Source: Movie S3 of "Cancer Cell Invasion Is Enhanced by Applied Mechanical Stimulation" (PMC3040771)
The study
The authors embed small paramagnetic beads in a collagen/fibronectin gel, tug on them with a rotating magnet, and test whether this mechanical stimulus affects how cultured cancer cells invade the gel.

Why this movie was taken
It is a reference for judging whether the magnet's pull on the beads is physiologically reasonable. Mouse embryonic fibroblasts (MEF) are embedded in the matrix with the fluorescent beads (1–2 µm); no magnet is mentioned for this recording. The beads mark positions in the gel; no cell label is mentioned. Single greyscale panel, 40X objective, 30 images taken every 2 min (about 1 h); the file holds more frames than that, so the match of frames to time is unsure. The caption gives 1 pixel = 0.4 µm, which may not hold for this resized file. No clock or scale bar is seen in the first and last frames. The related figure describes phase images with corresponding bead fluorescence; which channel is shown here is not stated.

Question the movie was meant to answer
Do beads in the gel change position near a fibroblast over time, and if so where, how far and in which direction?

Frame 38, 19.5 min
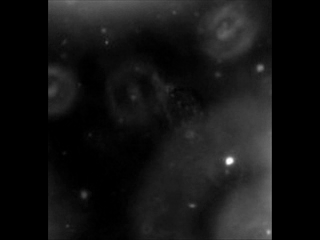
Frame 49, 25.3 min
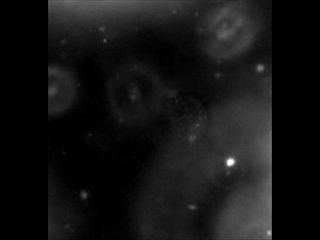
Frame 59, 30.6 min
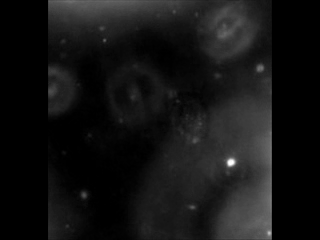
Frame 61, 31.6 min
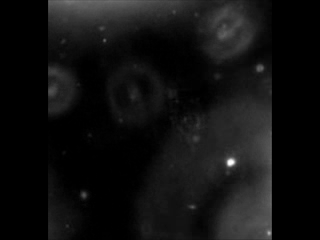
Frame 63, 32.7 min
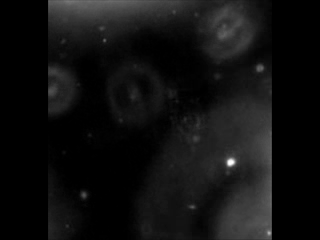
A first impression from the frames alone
Gel recoil barely fades with distance along the cell axis but is nearly absent to the sides. Seen: when the leading spots spring back, the pair ahead, more than twice as far from the granular patch as the bright bead, recoils by about as much or slightly more (2–3 px against about 2 px). By eye, the corner bead, which lies beyond the bright bead and is not mentioned in the notes, also appears to shift outward by 1–2 px at about the same time. Side beads at comparable distances move half a pixel or less. Known: aligned, tensed collagen fibres carry force much further along their length than an isotropic elastic gel would. Inference: the cell probably sits on a tensed fibre tract. A bead's displacement would then depend more on its place along that tract than on its distance, which matters when one nearby bead is used as a yardstick for the magnet's pull.

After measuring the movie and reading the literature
Gel springs back mainly along one fibroblast's axis
In one recoil beside one fibroblast, five beads off the two ends of the cell sprang outward while five beads to the left and right hardly moved, much as a plain elastic gel pulled between two points would behave, so aligned collagen fibres remain possible but untested.

This is one recoil beside one cell. The test that would settle the first reader's idea, imaging the collagen fibres, cannot be run on this movie, and bead depth is unknown.

A fibroblast in a collagen gel draws beads inward from both ends, then lets go. The first reader thought the rebound hardly weakened with distance along the cell's axis while nearly vanishing at the sides, suggesting a tensed fibre tract.

The rebound is real. Between images 10-12 and 15-16, five of five axial beads moved outward by 1.0-2.95 px, while five of five left, lower-left and far-right beads moved about 0.2 px or less radially. Synthetic shifts were recovered within 0.2 px. Drift plus zoom explains a third of the motion.

Three measurements narrow the claim. The pair and the bright bead lie off opposite ends of the cell, so they do not sample one decay curve; the pair is 53-68 px from the tip of a visible NW streak. On the one side with two beads roughly in line, recoil halves. And the sides are not simply quiet: two perpendicular beads move inward by 0.7-1.0 px and several oblique beads outward by 0.7-1.4 px.

The streak fades in images 12-14, as the beads rebound, the NW pair about one image before the bright bead. I infer a retracting protrusion. Two opposed forces in an isotropic gel, confined to the visible cell and streak, give R2 0.89 and leave-one-out 0.84; shuffled vectors never exceed 0.38. Weak side motion therefore needs no aligned fibres.

Evidence on the other side: without the pair, this model predicts only about half of its motion. The corner bead exceeds prediction by 1.4. Letting force carry further along the axis improves the visible-cell fit, though not its leave-one-out score; letting the NW end reach beyond the streak does equally well. A fibre strand and an unseen extension cannot be told apart. A defocused ring dot fitted poorly. Both ends also creep outward at the start and end of the movie without a retraction, and the opposite pattern during contraction is weaker once the axial beads are removed (-0.87 to -0.52).

The source paper reports MEF bead displacements of 0.08-5.1 um, with no angular or distance pattern in the passages read; Fig. 2C follows one bead. Pole-dominated and dipole fields around elongated cells in collagen are published (PMC3316584; PMC4909212). What remains is a caution: in this movie a bead's motion depended on its angle to the cell axis as well as its distance, so one bead is a poor yardstick.

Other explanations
(1) Fibre tract along the axis. Tested indirectly: letting the gel carry force further along the axis improves the visible-cell fit (R2 0.89 to 0.93, AICc -61.7 to -72.4), held-out pair R2 0.71 to 0.75, but lowers leave-one-out R2 (0.84 to 0.82). With free ends it adds nothing (AICc -73.2 to -72.8) and predicts worse (0.83 to 0.76). For: pair and corner exceed prediction; a faint spot between cell and pair moves about 2.7 px. Against: fading from bright to corner; no fibres imaged. About 25-30% as a needed ingredient.
(2) Unseen thin extension reaching nearer the pair: free NW force centre (133,61), bootstrap x 109-147, y 44-85. Fits as well as (1) by AICc; the two cannot be separated.
(3) Focus, magnification or drift: R2 0.32; left and right beads still; NW side starts an image earlier. Explains part of the slow creep; under 5% for the recoil.
(4) A second cell near the pair: about 5%; pair, bright and corner move together (r 0.91), but the NW lead is not against it.
(5) Different bead depths, saturated bright bead: not excluded, probably contributes to the misfit.

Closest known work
Nearest: PMC3316584 (opened by search terms): elongated invasive carcinoma cells in collagen give highly anisotropic displacement fields, large at the poles and small near the cell centre, in a gel regarded as isotropic above 10 um. Same pole-dominated pattern; differs in cell type and in having no single release event. Left as new: only one example during one spontaneous release by a MEF.
PMC4909212 (opened): elongated cells contract with a dipole pattern; displacement decays on average with large fluctuations put down to gel heterogeneity, cell shape and adhesions.
PMC6946139 (opened): protrusion retraction correlates with matrix displacement at minute scale; endothelial sprouts, true 3D.
PMC2764386 (opened): fibroblast pseudopods extend, retract and pull collagen fibres toward the cell; no angle or distance analysis in the passages read.
PMC6478854 (opened): far-reaching myofibroblast deformation fields, attributed to fibrous anisotropy; larger scale. Same idea as the first reader's inference.
PMC9280074, PMC5331102 (search abstracts only): network theory.

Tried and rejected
Translation, magnification and affine deformation (R2 0.06, 0.32, 0.59; affine leave-one-out 0.39). Dipole with ends held short of the streak, 18 points: R2 0.67-0.72; that set included the defocused ring dot, which was observed at (-0.4,-0.1) but predicted at (-0.5,-1.2) and was left out of the later 17-bead fits, which raises their R2. Stretched-axis (fibre proxy) model: see rivals. Gaussian fits of the bright bead's faint neighbour and of s219 jumped to other features and were dropped. Two scripts failed (9, 24) and were rewritten (12, 25). Corner left out: predicted (0.26, 0.62), observed (0.5, 0.9). The streak contrast dip at image 19 coincides with a brightness drop. A search for fibrin microbuckling found nothing relevant.

